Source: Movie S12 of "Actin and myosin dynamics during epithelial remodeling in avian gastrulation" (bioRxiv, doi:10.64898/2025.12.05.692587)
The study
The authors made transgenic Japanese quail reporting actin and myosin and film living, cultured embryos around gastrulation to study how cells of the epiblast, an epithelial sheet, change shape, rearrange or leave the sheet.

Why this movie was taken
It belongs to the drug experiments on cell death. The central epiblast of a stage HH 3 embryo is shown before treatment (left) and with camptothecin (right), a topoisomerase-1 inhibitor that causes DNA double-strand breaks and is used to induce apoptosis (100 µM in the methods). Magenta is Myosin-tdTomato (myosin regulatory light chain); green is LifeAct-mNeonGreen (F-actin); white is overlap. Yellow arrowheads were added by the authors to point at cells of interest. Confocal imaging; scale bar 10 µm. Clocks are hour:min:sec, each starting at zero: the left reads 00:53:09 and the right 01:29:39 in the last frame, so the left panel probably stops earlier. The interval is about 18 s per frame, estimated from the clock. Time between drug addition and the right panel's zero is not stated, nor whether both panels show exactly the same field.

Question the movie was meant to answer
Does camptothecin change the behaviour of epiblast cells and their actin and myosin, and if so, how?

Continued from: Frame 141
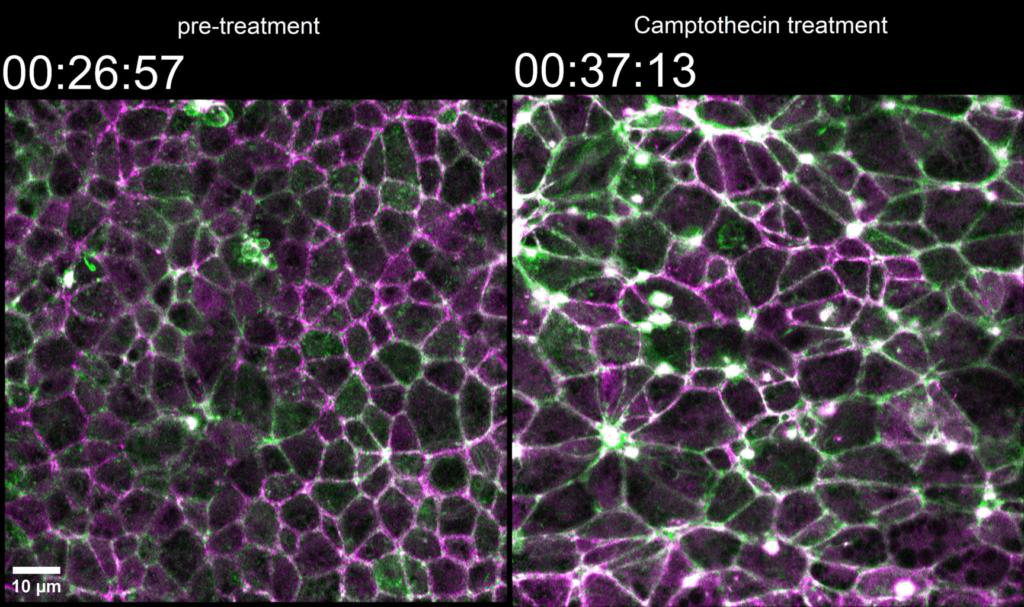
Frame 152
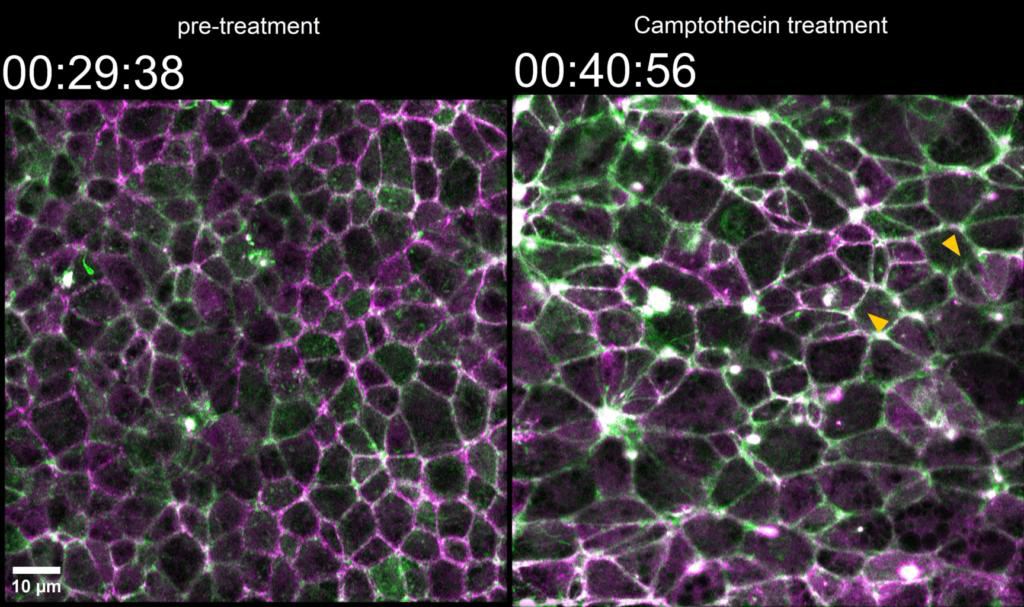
The untreated epiblast's blebbing remnant now breaks up. The cluster of LifeAct-lined rings draws into a compact patch by about 00:27:55 that still bears lobes at 00:28:13, then splits into a cluster of bright puncta by 00:29:38, while cell borders remain continuous around the site. Blebbing followed by fragmentation fits an apoptotic cell better than simple ingression, but a single plane cannot show whether the fragments lie above the sheet, below it or inside neighbours. At the upper edge, another LifeAct-lined body leaves view around 00:28:13 and ring-shaped signal is back there by 00:29:12, so it probably moves at the border of the field and is not cleared. The lower LifeAct-enriched cell stays enriched without condensing.

In the treated epiblast, remnants accumulate: two dense, overlap-rich bodies come together into one mass by 00:40:56. Neighbours may be pulling or packing them together, with removal perhaps failing to keep up. Two more cells are marked. The right-hand arrow appears to point to a narrow area beside a myosin-rich wedge, and neither marked cell has formed a node. The rosette's stretched neighbours stay joined, so its node remains anchored.

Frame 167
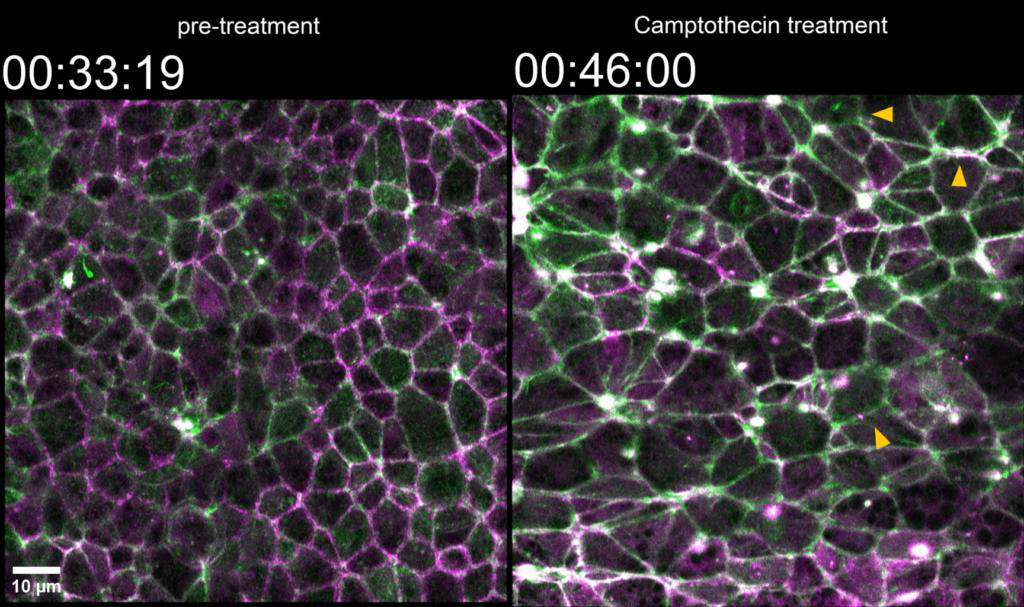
Both cells marked in the treated epiblast constrict, with different timing of actin and myosin. In the small left-hand cell both reporters rise together from about 00:41:36, myosin looking the stronger, and the cell is a compact star by about 00:45:20 with its neighbours' borders converging on it. In the right-hand cell LifeAct leads: it rises from about 00:42:17, myosin follows some 40 s later, and the cell is a dense strip from about 00:44:19. No gap opens at either site. Lower down, a newly marked cell gains diffuse LifeAct and keeps most of its area, so it may be starting the F-actin phase.

The combined remnant mass becomes lobed again by 00:46:00, so its two bodies were probably only packed together or overlapping, not fused as one. The older rosette's LifeAct-rich fringe shrinks around a persistent node, consistent with continued compaction.

Before treatment, the lower LifeAct-enriched cell stays open after about seven minutes and stands out less, so modest actin enrichment did not lead to collapse. The puncta of the fragmented remnant dwindle until one overlap-rich punctum and a few faint specks remain. The older remnant, left by the first marked cell, gains an irregular LifeAct fringe from about 00:31:10 and may be blebbing or being reshaped by neighbours.

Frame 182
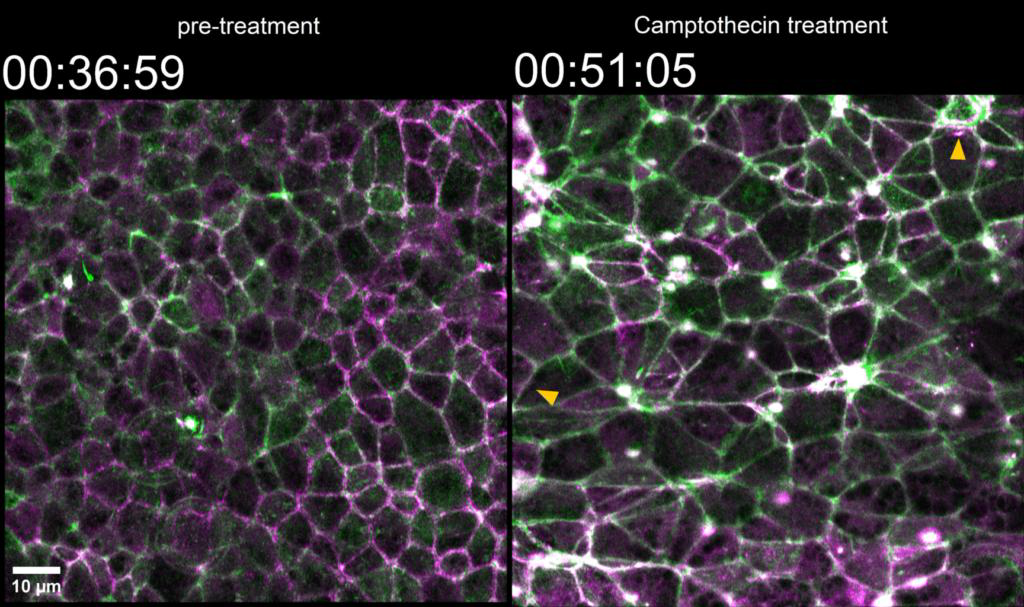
The treated epiblast loses two more cell areas by the LifeAct-first route. The lower marked cell brightens in LifeAct from about 00:45:40, gains myosin about a minute later, becomes speckled and overlap-rich as it shrinks around 00:47:42, and is a star-shaped node by 00:48:43. Three minutes from filling to node is close to earlier LifeAct-first collapses, which suggests one stereotyped programme. The cell above tapers toward the node and other borders straighten without a gap, so junctions probably transmit the pull. The upper left marked cell follows similar timing.

At the upper right, the cell above the marked dense strip fills with LifeAct by 00:48:43, then shrinks with overlap concentrated around its perimeter. A contractile ring, in this cell or its neighbours, probably contributes here alongside the internal meshwork.

Before treatment, the irregular LifeAct-fringed remnant of the first marked cell draws back into a compact body, so its earlier spreading was probably transient blebbing or remodelling rather than lasting fragmentation.

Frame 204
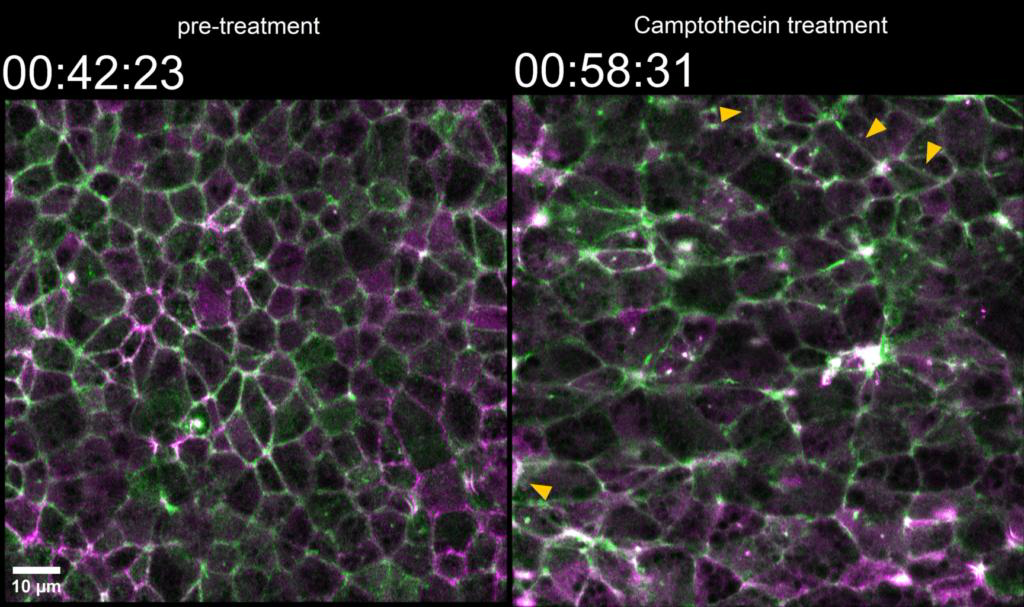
The treated epiblast shows fainter borders across most of the field, mainly after 00:54:48, and several nodes dim or shrink. LifeAct and myosin fall together, each by about 30% at the brightest structures between 00:52:26 and 00:58:31, so myosin is not being lost selectively. With dark inclusions and cell interiors also showing more clearly, a drift toward a deeper plane is the likelier reading than relaxation of junctional tension. The large rosette node stays dense, so its remnant has not been cleared, though its spokes are less distinct. The upper-right constricting cell shrinks to a dense patch before leaving view at the field's edge. Of the newly marked upper cells, none forms a node.

Before treatment, junctions around one small cell gain myosin, and its neighbours' borders radiate from it by 00:41:24. The cell stays open, so this may be a contractile ring or a rosette rather than cell loss. The first marked cell's compact remnant persists with a LifeAct-rich rim, and junctions just below it become myosin-rich; neighbours could be squeezing or engulfing it.

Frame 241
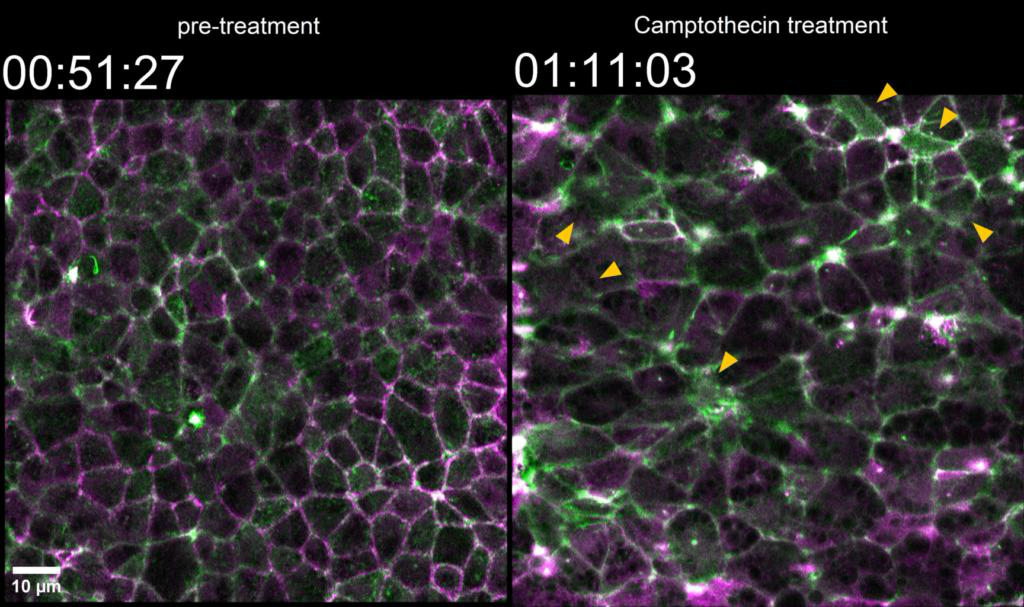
Camptothecin-treated cells keep constricting, so the earlier dimming was not a lasting, sheet-wide loss of contractility. The marked central cell gains LifeAct from about 01:02:35, doubling by 01:03:16 before myosin rises, then shrinks to a compact, overlap-rich node by 01:09:01 with neighbours' borders joined to it. Two cells above it follow: one is a node by 01:06:39, and a broader one gathers actin clumps from about 01:04:37 and condenses by 01:08:00. Two upper-right marked cells keep their outlines for over ten minutes, then fill with LifeAct mainly after 01:09:01. The onset of filling is therefore probably abrupt, even after a long delay; a lower cell also fills by 01:11:03.

Remnants now break up. The large rosette node shrinks to a dense spot beside rounded, myosin-rich bodies. A marked cell next to it condenses into a branched star around 01:05:17 to 01:06:39 and then sprouts finger-like, myosin-lined lobes, and the broader upper collapse gains similar lobes beside its node. This favours apoptotic blebbing, driven by cortical contraction, over simple ingression, though clearance remains unproven.

Before treatment, the small ringed cell stays open as its myosin-rich border fades, so that contraction was transient. Myosin becomes prominent on many lower-right junctions while the cells stay open, and the compact remnant persists.

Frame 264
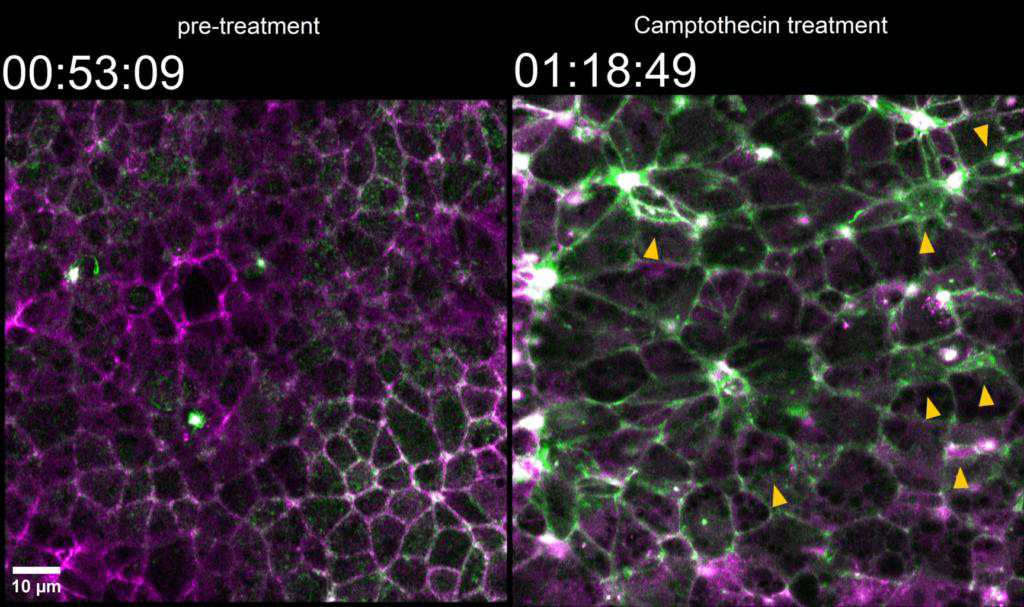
Camptothecin-treated cells constrict in a cluster, mostly by the LifeAct-first route. The two marked left-hand cells fill with F-actin by 01:13:45, shrink while overlap spreads inward, and are dense nodes by 01:17:28. Borders around them straighten into spokes without an obvious gap, showing that contraction and adhesion persist after more than an hour. Two upper-right cells and another below also condense, and a neighbour fills with LifeAct by 01:18:49.

The small marked cell beside the new upper node behaves differently: its overlap-rich perimeter flattens and tilts toward the node without the interior filling. A contractile ring may be closing it, or its neighbour's collapse may be pulling it. The central node tightens but keeps small lobes, consistent with blebbing.

Before treatment, the apparent switch to myosin across part of the sheet is not a biological change. In the last recorded frame alone, about 15 s after the one before, LifeAct vanishes from most borders while overall myosin is unchanged and one dark, ringed cell comes into view; focus or acquisition probably failed. The panel then stays on that frame at 00:53:09, ending the comparison.

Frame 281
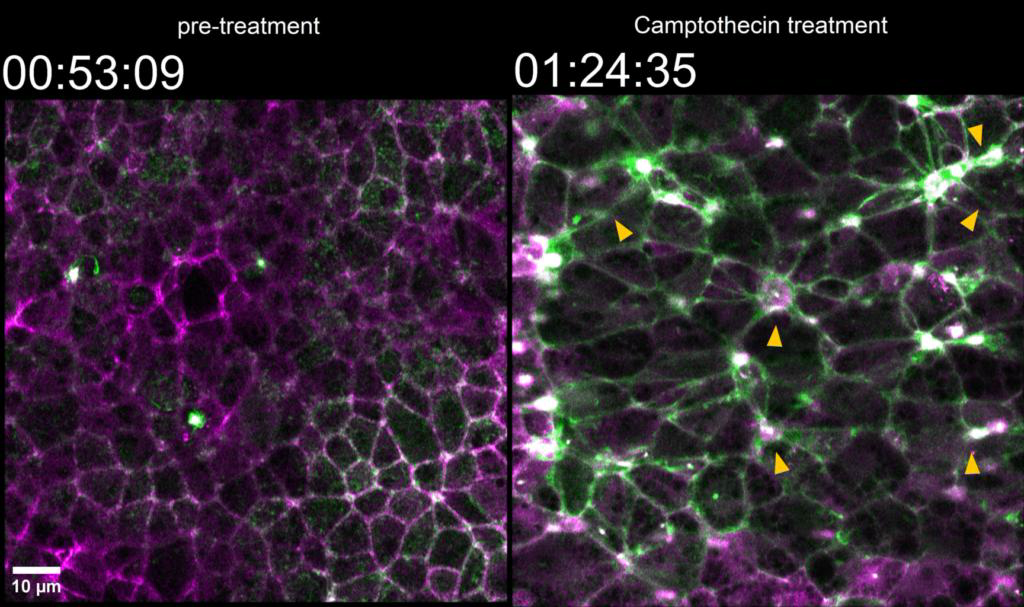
Camptothecin-treated cells still collapse individually after more than 80 minutes, and the central marked cell shows the full sequence. It keeps a wide, dim apical area until about 01:21:52, gains diffuse LifeAct by 01:22:12 and myosin about half a minute later, becomes speckled with overlap as it shrinks by 01:23:34, and a minute later is a small myosin-rich patch with neighbours' borders drawn into spokes. At two to three minutes, its pace matches collapses more than an hour earlier. It does not border the older central node, and the large cell between them stays open, so a direct pull from an adjacent collapse is not required. This favours a trigger within each cell, probably its own damage response.

The LifeAct-filled upper-right cell condenses by 01:21:52 and packs against the node beside it, while a cell lower on that side forms another node. The upper-left ringed cell narrows into a dense strip without its interior visibly filling, supporting perimeter contraction, though pull from its neighbour could contribute.

The stopped pre-treatment panel adds no evidence.

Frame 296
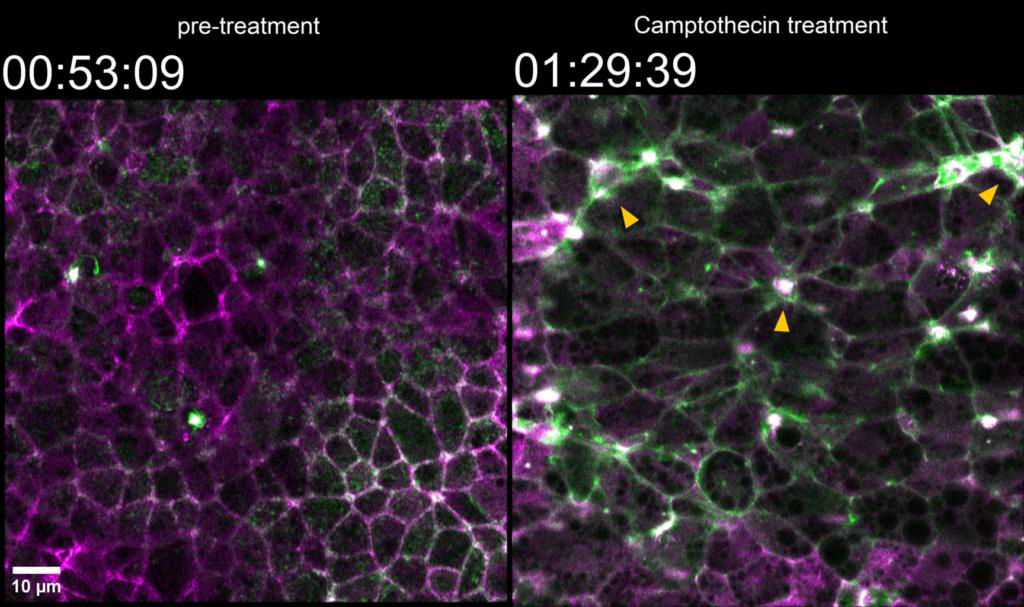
The central camptothecin-treated cell moves from rapid contraction into consolidation. Its speckled, myosin-rich patch draws into a dense, overlap-rich node by about 01:27:17, then tightens more slowly, probably as myosin II compacts the remaining actin meshwork. Neighbours' borders stay joined to it without an obvious gap, although the spokes are less distinct by 01:29:39. Fainter borders and more conspicuous dark inclusions, especially in the lower epiblast, could reflect imaging deeper rather than relaxation.

Collapse also continues beside older nodes. The upper-left marked area brightens with LifeAct after about 01:27:17, then becomes a compact, overlap-rich patch by 01:29:39. At the upper-right field edge, a LifeAct-rich area develops overlap against the elongated remnant mass, but its final shape is cut off.

The movie thus ends with constriction still under way and many remnants present. Compared with the sparse untreated losses, this supports camptothecin increasing an existing actomyosin-driven programme, probably apoptotic; without a death marker or depth views, neither apoptosis nor the direction of clearance is established.

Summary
The epiblast is a sheet of cells joined by tension-bearing actomyosin borders. Before treatment it stays mostly compact: one marked cell fills with F-actin from about 00:06:22 and closes to a spot by 00:09:33, and another shrinks to a LifeAct-dominated spot by about 00:17:25, then blebs from 00:22:30 and breaks into puncta around 00:29:38.

The camptothecin-treated sheet already has stretched cells and dense actomyosin masses at its time zero. Its cells then collapse one by one until 01:29:39. In 11 of 17 collapses followed closely, F-actin rises roughly 20 s to 2 min before myosin; the cell then shrinks within minutes to a star-shaped node (00:06:25–00:08:47; 01:22:12–01:24:35). In four both rise together, and in two myosin leads (about 00:19:37–00:21:39; 00:24:00–00:26:43). Neighbours' borders stretch into spokes without obvious gaps, so adhesion probably carries the pull and keeps the sheet closed. Remnants accumulate, and some become lobed or break up by 01:11:03. Borders fade around 00:58:31 and late in the movie, but both reporters fall together, so a shift in imaged depth is the likelier cause.

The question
Partly. Camptothecin-treated epiblast shows many more actomyosin-rich collapses than the pre-treatment sheet, with denser nodes and more stretched neighbours (00:13:52, 00:32:49, 00:51:05, 01:29:39, against pre-treatment 00:10:02 to 00:36:59). Similar constriction occurs without the drug, so camptothecin probably increases an existing programme rather than creating a new one; speed is not clearly different. Other movies of the study fit an apoptotic programme: a cell labelled as apoptotic extrusion fills and closes to the same kind of node, and dense bodies cover about 4 to 6% of a control anterior epiblast but under 0.5% with the caspase inhibitor Q-VD-OPh.

The movie cannot show that the drug alone is responsible. There is no vehicle control, the treated embryo is older, the fields may differ, and the pre-treatment panel stops at 00:53:09 on a faulty frame. Myosin signal also fades faster than LifeAct in both panels over the first 25 minutes, so their balance cannot be compared between early and late times. Without a death marker or depth views here, apoptosis and the direction of cell exit remain unproven.

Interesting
1. Strong F-actin filling goes straight into collapse, but modest enrichment does not commit a cell. In one treated cell LifeAct rises threefold between 00:30:27 and 00:32:08 as the cell contracts, whereas an untreated cell stays near one and a half times its earlier level for about seven minutes and remains open at 00:33:19. A threshold of actin, or of the myosin that follows, may separate the two. Moderately sure of the order, unsure of the cause; image a Rho activity sensor with a caspase reporter, and inhibit ROCK after filling.

2. Collapses often occur beside older nodes, building rosettes. Pull from one cell might promote the next, or damage may be clustered. The central cell at 01:24:35 collapses without bordering the older central node, so contact is not essential. Low confidence; test clustering statistically, and laser-cut the spokes.

3. Remnants differ in fate even without the drug. The first untreated cell's remnant persists for over 40 minutes, with neighbours' myosin converging on it for a minute or two around 00:19:38, while the second blebs and fragments within about ten minutes. Treated remnants mostly persist or accumulate, though some become lobed. Clearance may be slow in general and overwhelmed when many cells die, or remnants may lie at different depths. Low to moderate confidence; image in depth with membrane and phagosome markers.

